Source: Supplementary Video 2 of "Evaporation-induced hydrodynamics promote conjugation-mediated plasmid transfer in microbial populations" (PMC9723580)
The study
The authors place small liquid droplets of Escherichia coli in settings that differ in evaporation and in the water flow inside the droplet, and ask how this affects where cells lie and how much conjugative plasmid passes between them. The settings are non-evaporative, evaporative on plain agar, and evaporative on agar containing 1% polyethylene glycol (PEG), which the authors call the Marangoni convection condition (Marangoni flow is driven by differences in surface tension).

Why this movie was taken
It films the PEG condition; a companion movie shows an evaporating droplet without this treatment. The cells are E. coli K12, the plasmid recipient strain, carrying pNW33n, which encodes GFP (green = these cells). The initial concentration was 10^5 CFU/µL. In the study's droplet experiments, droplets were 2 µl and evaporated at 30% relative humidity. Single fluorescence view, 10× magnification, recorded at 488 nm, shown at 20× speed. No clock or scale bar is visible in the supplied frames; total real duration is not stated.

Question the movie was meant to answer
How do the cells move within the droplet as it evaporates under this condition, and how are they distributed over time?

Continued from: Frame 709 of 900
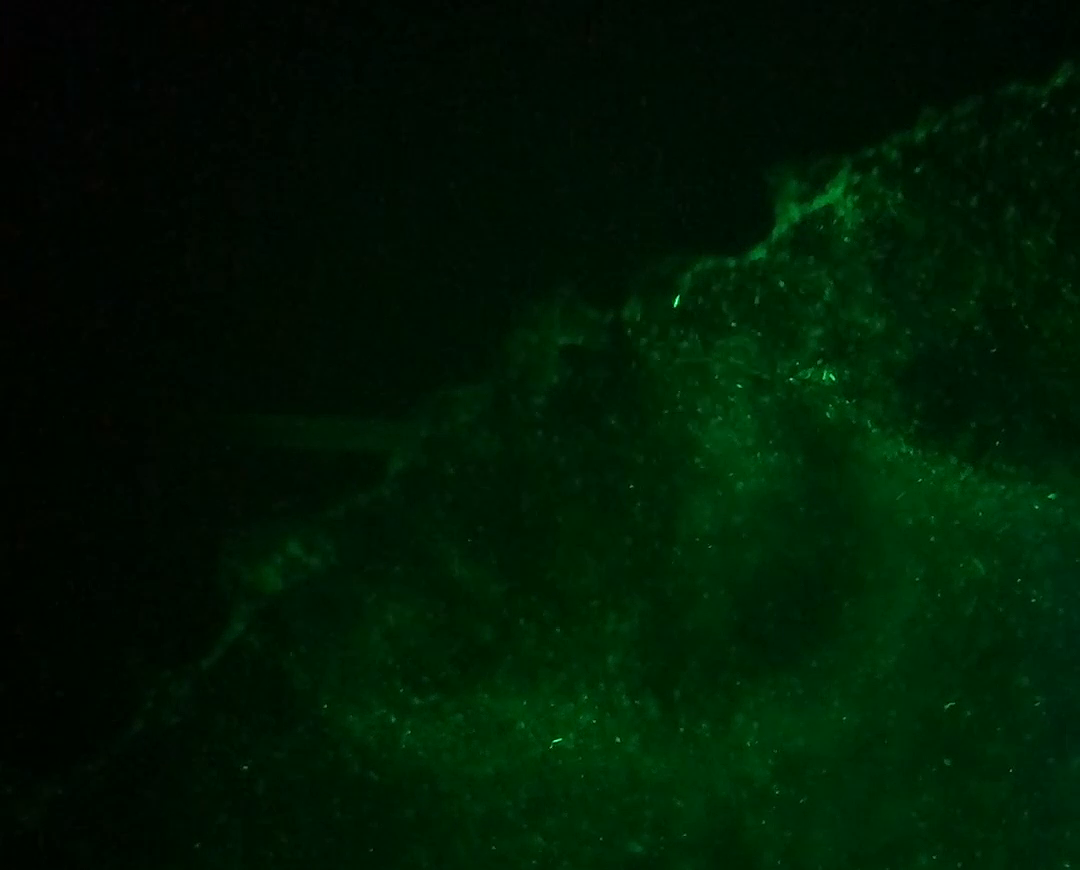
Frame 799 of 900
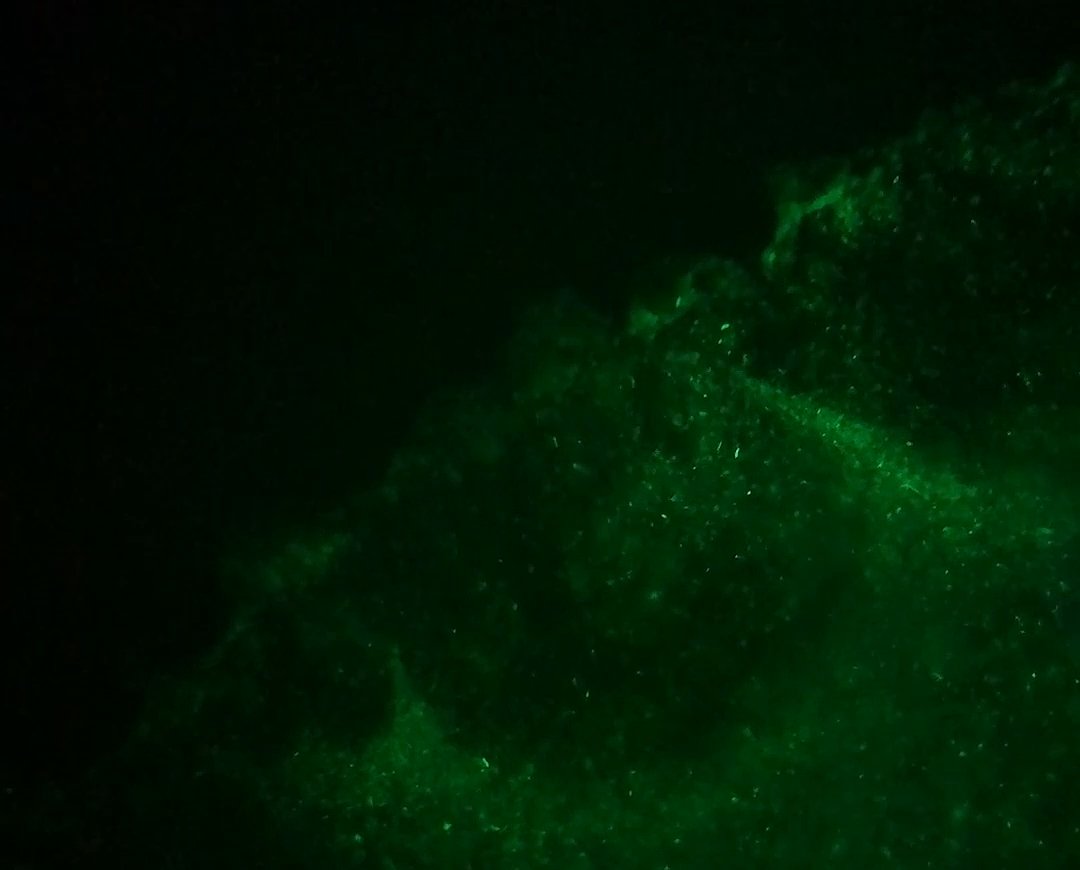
Converging flows are gathering *E. coli* into sharp boundaries again: arms come and go, but the main ridge persists and is rebuilt. In-focus recipients approach the ridge from both sides, from the cleared pocket next to the margin and from the interior, and then run along it toward its rimward end. It condenses into a dense, tapering wedge and brightens as it does. This directly supports the earlier inference that neighbouring flow cells meet along the ridge. The other, larger pocket does the opposite: most of its tracked cells move away from its middle, toward its walls.

The bright bodies that had collected at the ridge's end move off toward the margin and scatter; a few stop there and stay put, while the broken arm spreads into a loose cloud. The flattened belt shifts inward, then raises a small point that grows into a rimward cusp between two emptier pockets. A long body in the belt drifts sideways toward the cusp's base, as expected if flows also converge there.

At the margin, the strand beside the lodged clump buckles into an arch. The clump stays put but dims by more than half while the ridge brightens, so focal shift or local loss of signal fits better than general bleaching. Marangoni stress remains the probable driver. Such crowding could favour mating contacts if donors were present.

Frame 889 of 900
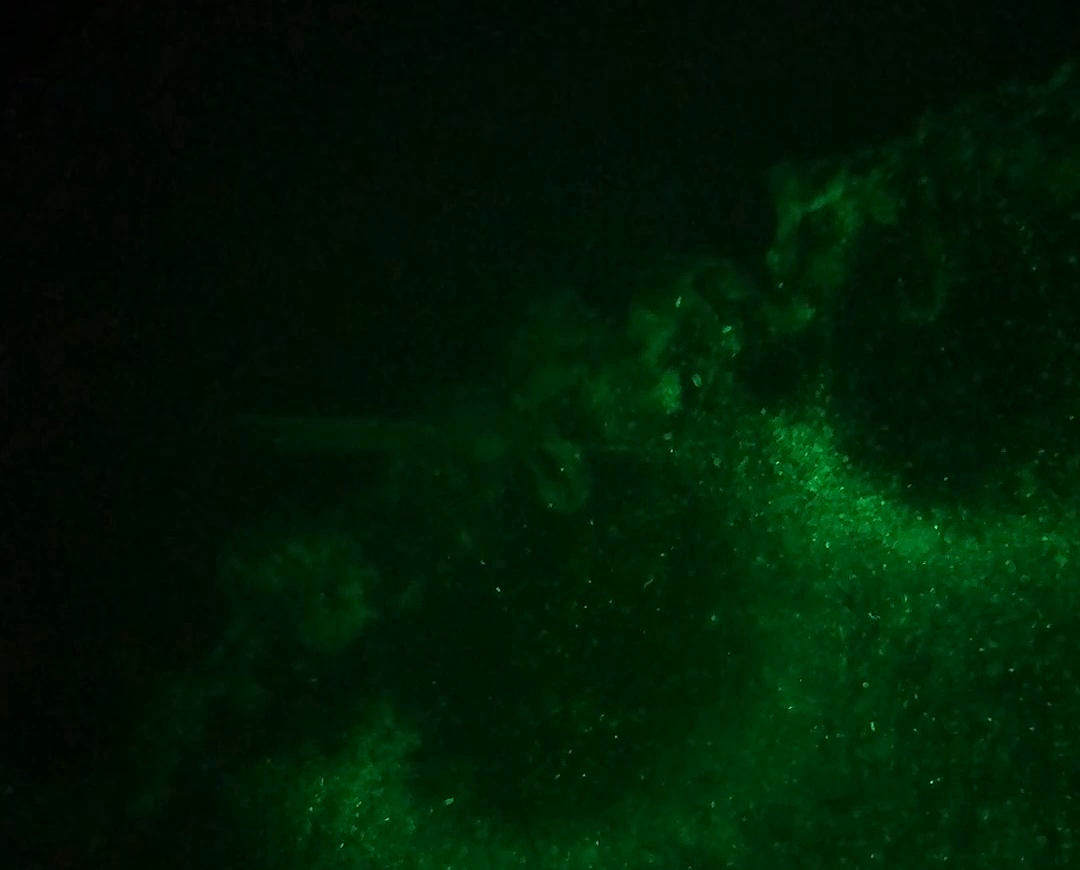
Diverging flow is sweeping *E. coli* out of the near-edge pockets and packing them into broader walls. At first, nearly three-quarters of tracked cells in the larger pocket move away from its middle; later the pattern weakens as the pocket empties. The loose cloud thins away there, and at least some of its cells probably joined the walls. Recipients still approach the main wedge from both sides. It loses its thin rimward tip, then thickens, brightens and bends steadily into a dense, curved wall as the pocket beside it empties and rounds. A faint spur rises from the wall and stays small.

The cusp first stretches toward a deposit at the margin, then breaks from its tip and blunts into a wide mass, suggesting that the converging flows have weakened or shifted there.

The margin thickens into folded and looped masses at several places. A patch appears early near the kink and stays put, and a looped strand forms farther along, just inside the margin. Some cells are therefore being stranded, although part of this material may be older rim deposit folding up. The lodged clump remains fixed.

Recipients lie mainly in uneven interior crowds with patchy edge deposits, rather than a continuous coffee ring. Such crowding could bring mating partners together, but contact and transfer are not tested here.

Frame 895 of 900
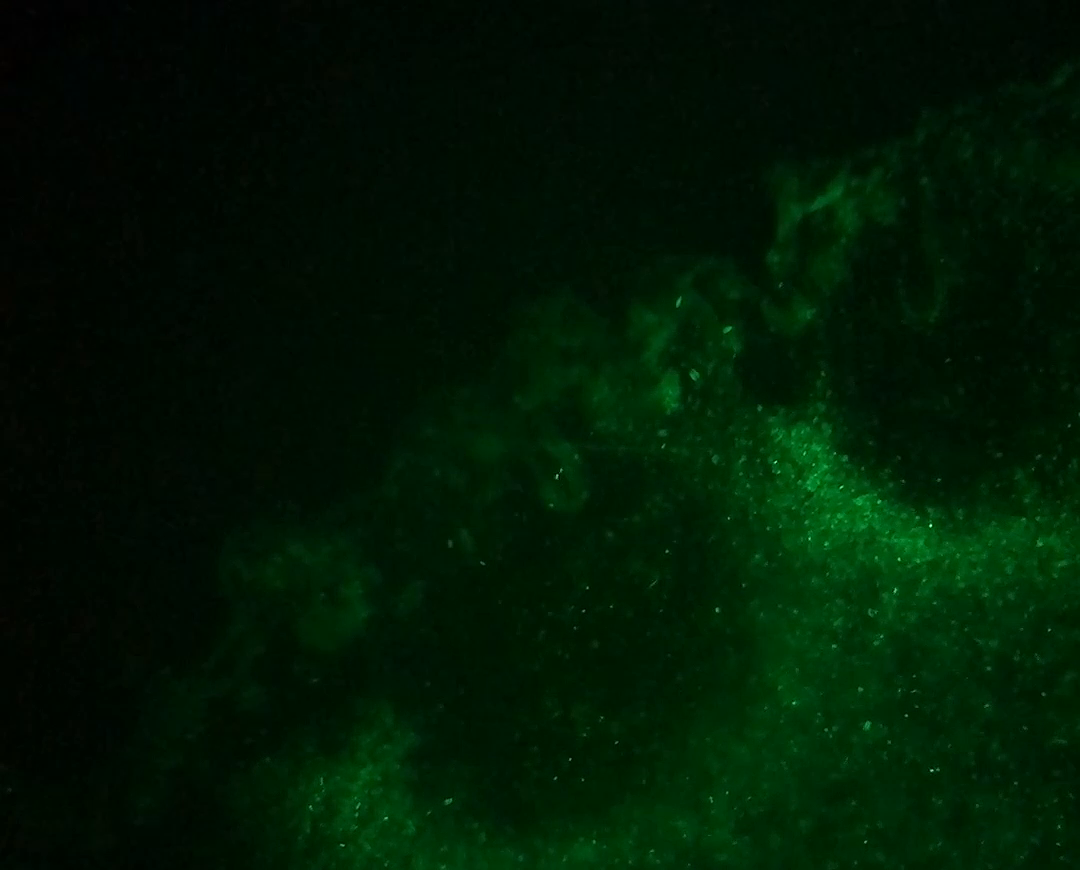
The *E. coli* crowd pattern holds its shape while cells keep streaming through it, so the walls are still fed by flow rather than being settled deposits. Recipients in the belt behind the curved wall move rimward together, about as fast as cells near the edge did early in the movie or somewhat faster. The wall itself creeps more slowly in the same general direction, and cells in the pocket on its other side approach it too, so it lies where flows meet.

In the larger pocket the prevailing drift of in-focus recipients is slow and away from the margin, although individual cells differ. Opposite drifts in neighbouring places fit continuing recirculation; independent swimming would not give such shared directions, though it may account for the exceptions.

By contrast, the looped strands, the lodged clump and the second dense mass show no measurable common drift. That supports stranding for the rim material, while the second mass may lie where flow is weak. Recipients remain crowded mainly inside, without a continuous coffee ring.

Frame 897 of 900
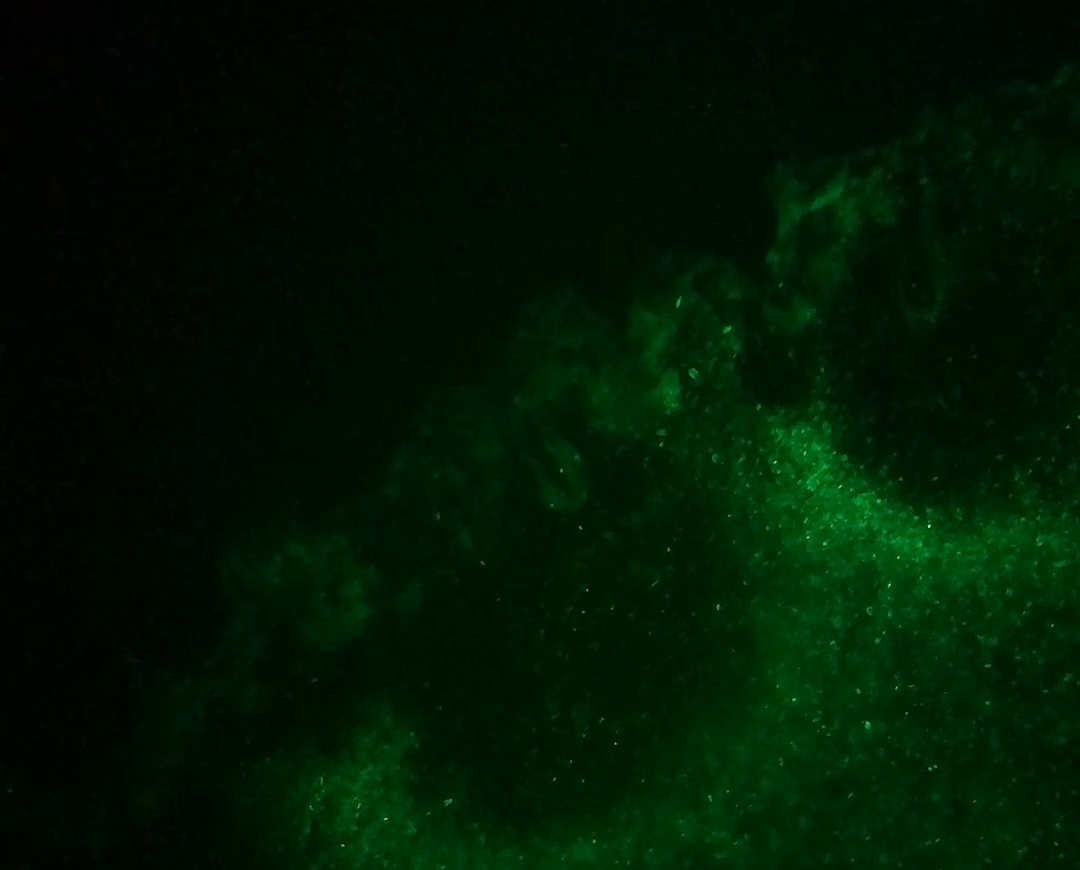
The *E. coli* crowd pattern did not visibly change over these two frames, but the liquid inside it is still moving. Recipients in the belt behind the curved wall shift rimward together by a small, measurable step, the wall creeps slightly the same way, and cells in the larger pocket shift slightly away from the margin. These are the same directions as in the preceding frames, so near-arrest can be excluded for the belt; the stable outlines reflect steady flow.

The rim strands, the lodged clump and the second dense mass show no common shift. Single spots that appear, vanish or jump in this interval probably change focus or orientation, and none shows new deposition.

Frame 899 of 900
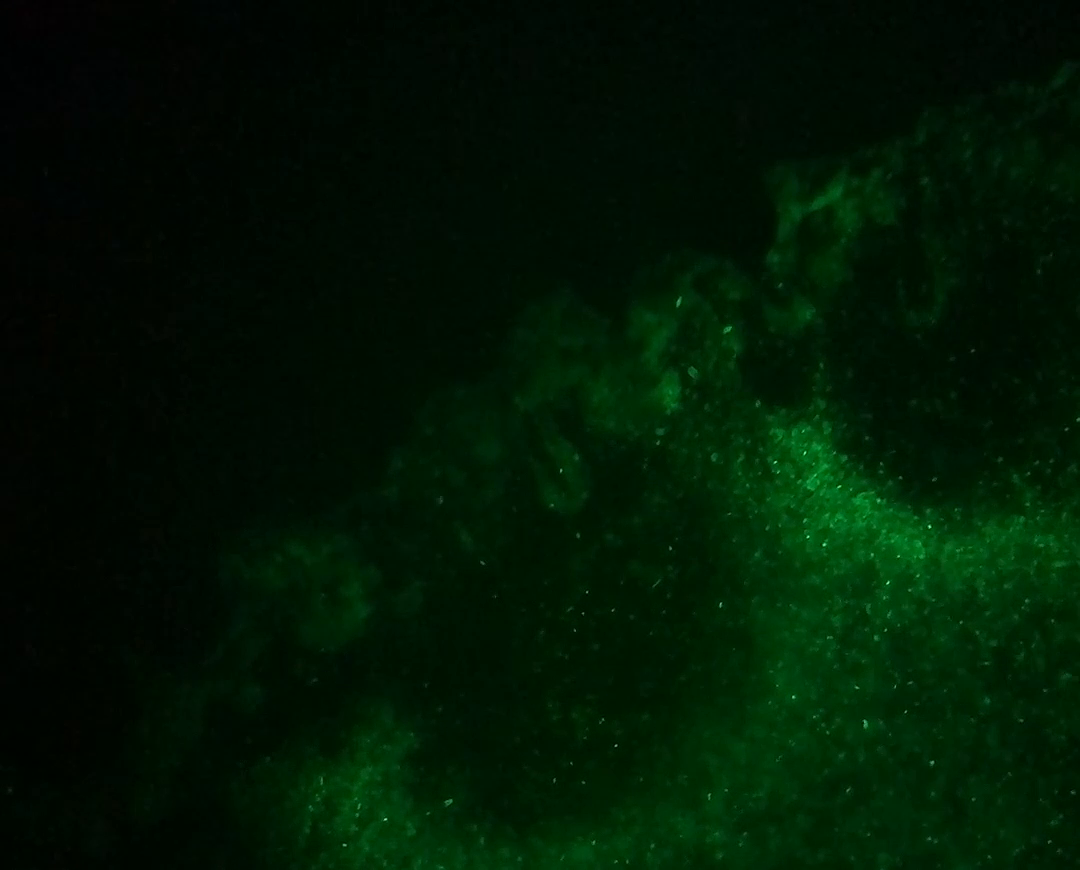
The *E. coli* crowd pattern again holds its shape, and recipients behind the curved wall again move rimward as a group. The step is small because only two frames have passed; it matches the preceding frames and is at least as fast as the early drift near the edge, so the flow is not a weak residue. The wall barely creeps, the larger pocket's cells shift slightly away from the margin, and the rim strands, lodged clump and second dense mass stay put. Shared motion beside fixed deposits fits bulk flow feeding the wall better than independent swimming.

The movie therefore ends before the liquid has dried in this sector, with recipients concentrated in interior walls and belts, plus patchy stranded rim material, and no continuous coffee ring. The final dried pattern is not shown. Recirculation, probably Marangoni-driven, remains the best explanation for this history. Whether such crowding would raise plasmid transfer cannot be read from this recipient-only view.

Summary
Evaporation and internal flow, more than swimming, move these GFP-labelled *E. coli* recipients. Cells begin dispersed, with a thin edge band (frame 1). Outward flow, probably capillary, builds a rim at a pinned contact line (frames 1–35), but the rim's gain levels off by frame 95 and it then loses signal faster than the interior. From frame 113 a bright body leaves the rim and circulates near it; from frames 287 to 583 a clump makes some 25 circuits, usually sharp going rimward and blurred returning. This is strong evidence for recirculation at different depths, probably Marangoni-driven. The roll widens inward and the belt of cells retreats with it, although in-focus cells keep moving outward. From frame 297 the margin retreats between sticking points.

Cells next gather into ridges around cleared pockets (frame 639). Ridges fork, break and reform (frames 709–799), fed from both sides, then broaden into interior walls (frame 889). These hold their outlines through frame 899 while cells still stream into them, so drying is unfinished. Some material is stranded at the edge. Real times are unknown; frame numbers give only order.

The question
Under PEG, cells first move outward, but a near-edge roll intercepts many of them, and they lie in uneven interior crowds rather than a continuous coffee ring when the movie stops. The distribution part is answered clearly for this sector: compare the rim in frames 35 and 205 with the ridge in frame 639 and the walls in frames 889–899. In the companion movie without PEG, the rim instead grows into a broad, dense, continuous band on a pinned edge. The movement part is largely answered: most tracked cells near the edge move outward early, and the clump shows the return. Depth is inferred from blur, not measured. The contrast fits a PEG effect, and other PEG droplets show opposed outward and inward flows [PMC5428518], but one droplet of each kind cannot prove it or exclude a part played by the receding margin. Surface tension and plasmid transfer are not measured.

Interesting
1. Plumes along the belt (frame 205) give way to fewer, larger lobes (frame 525) and then walls around pockets (frames 639–889), where cells converge from both sides (frames 735–889). Small near-edge flows merge into larger ones in other droplets [PMC6494804], and the walls could be local hotspots for mating contacts. The pattern and convergence are clear; the cause is moderately likely. Track tracer beads and non-motile cells in depth, then map transconjugants, using labelled donors.

2. The retreating margin leaves folded, looped strands of GFP-labelled material (from frame 525; clear in frames 889–899). Cells may cohere through matrix or PEG, though drying alone could fold them. I am fairly sure of the strands, unsure of cohesion. Stain for curli, cellulose and extracellular DNA, and compare matrix mutants and beads.

3. Elongated bodies are present from frame 1, so drying did not create them all. They may be filamentous cells, chains, clumps or debris, and could move or lodge differently from single cells. Their identity is uncertain. Image at higher magnification with membrane and DNA stains, with and without pNW33n.

